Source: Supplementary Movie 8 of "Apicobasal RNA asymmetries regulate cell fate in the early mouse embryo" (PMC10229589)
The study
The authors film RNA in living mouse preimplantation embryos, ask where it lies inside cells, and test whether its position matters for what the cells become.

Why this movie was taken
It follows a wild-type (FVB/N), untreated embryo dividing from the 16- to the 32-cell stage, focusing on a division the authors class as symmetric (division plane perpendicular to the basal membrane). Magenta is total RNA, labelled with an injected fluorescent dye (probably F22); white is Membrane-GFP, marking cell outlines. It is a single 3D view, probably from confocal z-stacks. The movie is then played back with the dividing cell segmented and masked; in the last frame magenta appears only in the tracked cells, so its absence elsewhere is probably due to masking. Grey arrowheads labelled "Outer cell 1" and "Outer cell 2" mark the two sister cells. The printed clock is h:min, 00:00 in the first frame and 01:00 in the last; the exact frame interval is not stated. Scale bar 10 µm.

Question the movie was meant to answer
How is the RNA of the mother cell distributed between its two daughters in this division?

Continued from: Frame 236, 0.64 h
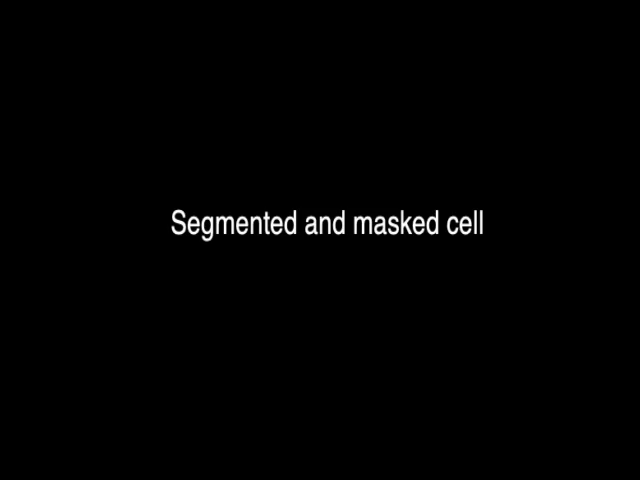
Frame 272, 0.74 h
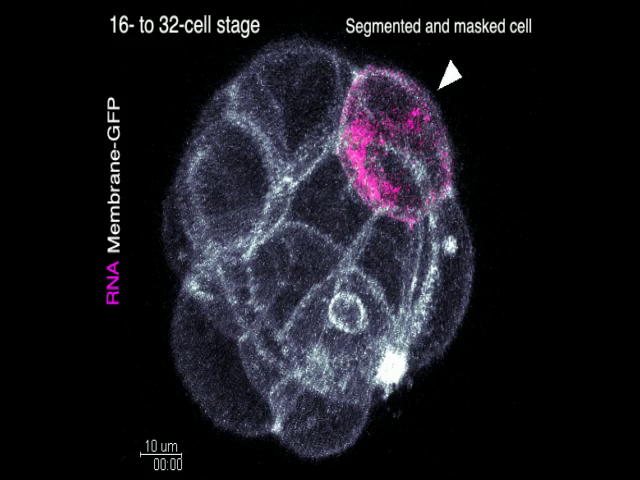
The mother outer cell is polarised just before division, with its RNA concentrated along its base. The clock restarts at 00:00, but the cell outlines and the crisp Membrane-GFP ring match 05:32, before the two domes appeared, so this is a replay and not later development. RNA elsewhere has been masked away, not lost.

The mother measures about 40 by 27 µm in this view, so she is still elongated and not the sphere expected in mid-mitosis. Dense RNA lines roughly 25 µm of her interior-facing side, with scattered foci nearer the free surface and little in the end next to the upper neighbour. Part of the compact cluster I saw at 05:32 falls outside the mask, so some of it was probably the neighbour's, and the mother's own RNA forms a longer band than that cluster suggested. A plane perpendicular to this base could give both daughters RNA, but the uneven spread means their shares would depend on where it cuts.

A short Membrane-GFP streak crosses the cell above a dark, RNA-bordered area. I probably took this streak for the mother's inner border at 05:32; the authors' mask includes the profile beneath it. It may be a fold or an overlapping surface, and the dark area possibly a nucleus.

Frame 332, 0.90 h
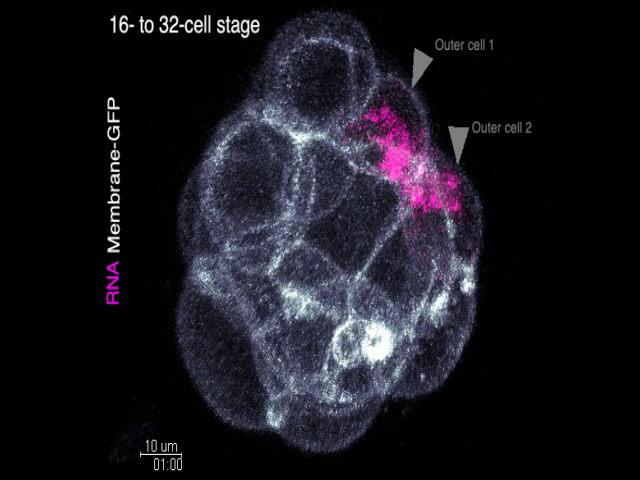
The mother outer cell divides into two outer daughters, and both inherit RNA. By 00:30 on the replay clock, Outer cell 1 holds a dense cluster toward the interior, beneath an RNA-poor dome. Outer cell 2 has a streak in its dome, and further foci beside the shared contact and in a tapered part reaching inward. That part is inside the masked RNA region, so what I called a neighbour's possible wedged tip probably belongs to Outer cell 2, and my "thin streak" undercounted its share. The brightest cluster I saw at 06:03 is mostly missing from the mask, so it was probably the upper neighbour's.

By 01:00 both domes are flattening, and the densest RNA lies on both sides of the sisters' shared contact, almost as one band, with little in Outer cell 2's tapered end. The disputed cluster near that contact is inside the mask and on Outer cell 1's side; the one against the upper neighbour is largely outside it. The sisters' microtubules could gather RNA at their contact, but none are labelled.

In displayed signal, Outer cell 1 holds about 56–68% at 00:30 and 51–63% at 01:00, depending on where the unclear border between the sisters is drawn. Inheritance is therefore shared and close enough that this view cannot separate equal from modestly unequal.

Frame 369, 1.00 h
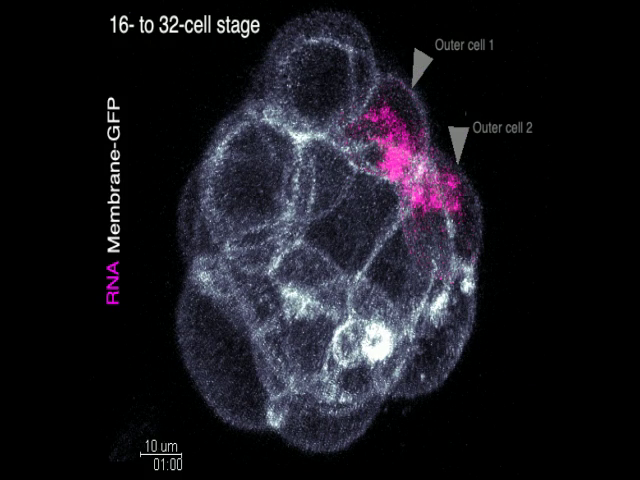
The embryo does not develop further here: the clock stays at 01:00 and every contact and RNA focus is unchanged, so the movie ends on a held time point, about an hour after the mother was last seen undivided.

The two sisters remain outer cells, and both contain RNA. Outer cell 1's RNA runs from the shared contact along its interior side, with little beneath its free surface, so at this time it is both basal and contact-facing. Outer cell 2's densest RNA sits beside the same contact, with a weak haze in its tapered part. This fits a cut perpendicular to the mother's base, which would give each daughter part of the RNA lining it, followed by some redistribution.

Any excess in Outer cell 1 is small and uncertain: it holds between about half and five-eighths of the displayed RNA signal, because Membrane-GFP does not cleanly separate the sisters and moving their border slightly changes the result. The movie supports shared inheritance, compatible with the authors' conclusion of even inheritance, but one projected view cannot prove equality or show any effect on fate.

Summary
In this compacted embryo, outer cells have a free apical surface and a basal side facing their neighbours, and several hold RNA mainly on that inner side. From 00:00, divisions were staggered: outer cells rounded at different times, as expected from mitotic cortical tension, although changes in viewing depth obscured several possible divisions. The tracked mother can be followed from 00:00 as a large, elongated outer cell whose RNA was usually biased toward its inner side. At 05:32 (replay 00:00) she had RNA along about 25 µm of her base and only scattered foci toward her free surface. By 06:03 she had become two domed outer cells; rounding and furrowing fell between samples. By 06:33 both were flattening, with dense RNA on either side of their shared contact. After about 08:00 the sisters can no longer be compared: a large RNA-containing cell domes out and rounds between them, Outer cell 2's arrowhead moves to a dim sliver below it, and the cluster at Outer cell 1's base may belong to a neighbour. Later masked frames replay 05:32–06:33 rather than further development.

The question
Largely answered for this one division. Both daughters inherit the mother's RNA, and both stay outside. The masked replay shows this best: RNA lines the mother's base at 00:00, appears in both daughters at 00:30, and flanks their contact at 01:00 (the final frame). This fits a cut perpendicular to the basal side that gives each daughter part of the RNA lining it. Outer cell 1 holds about 56–68% of the displayed signal at 00:30 and 51–63% at 01:00, depending on where the indistinct border between the sisters is drawn. That is compatible with the even inheritance the authors report, but a single projected view cannot prove it. By contrast, in their film of asymmetric division the basal cluster passes to the inner daughter. The unmasked 06:03 frame alone misleads, because its brightest cluster lies mostly outside the daughters' masked RNA. The movie shows no effect on fate.

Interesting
First, RNA gathers beside the sisters' new contact by replay 01:00. Microtubules around a persistent intercellular bridge might collect it; confidence is moderate for the pattern and low for the cause. Label microtubules and midbodies, then depolymerise microtubules just after division.

Second, several rounded, possibly mitotic cells here have scattered RNA foci, yet in the authors' asymmetric-division film a rounded cell keeps its basal cluster until it divides, and the mother here was basally enriched half an hour or less before her division. Retention through mitosis is therefore more likely than general loosening, and the scattered cells may simply have lacked a cluster; confidence is moderate. Film chromosomes and RNA every few minutes and measure RNA along the apical–basal axis.

Third, a Membrane-GFP ring about 8 µm across, with RNA inside at 05:32 and 06:03, lies deep among the cells, and a similar outline, stretched to an oval of about 7 by 14 µm at 08:04, is still present at 10:05. It could be an enclosed fragment carrying RNA or the tip of a cell; confidence is high that it recurs, low for its identity. Reconstruct it through the full z-stacks, with DNA and cell-death markers, to see whether it connects to a cell.

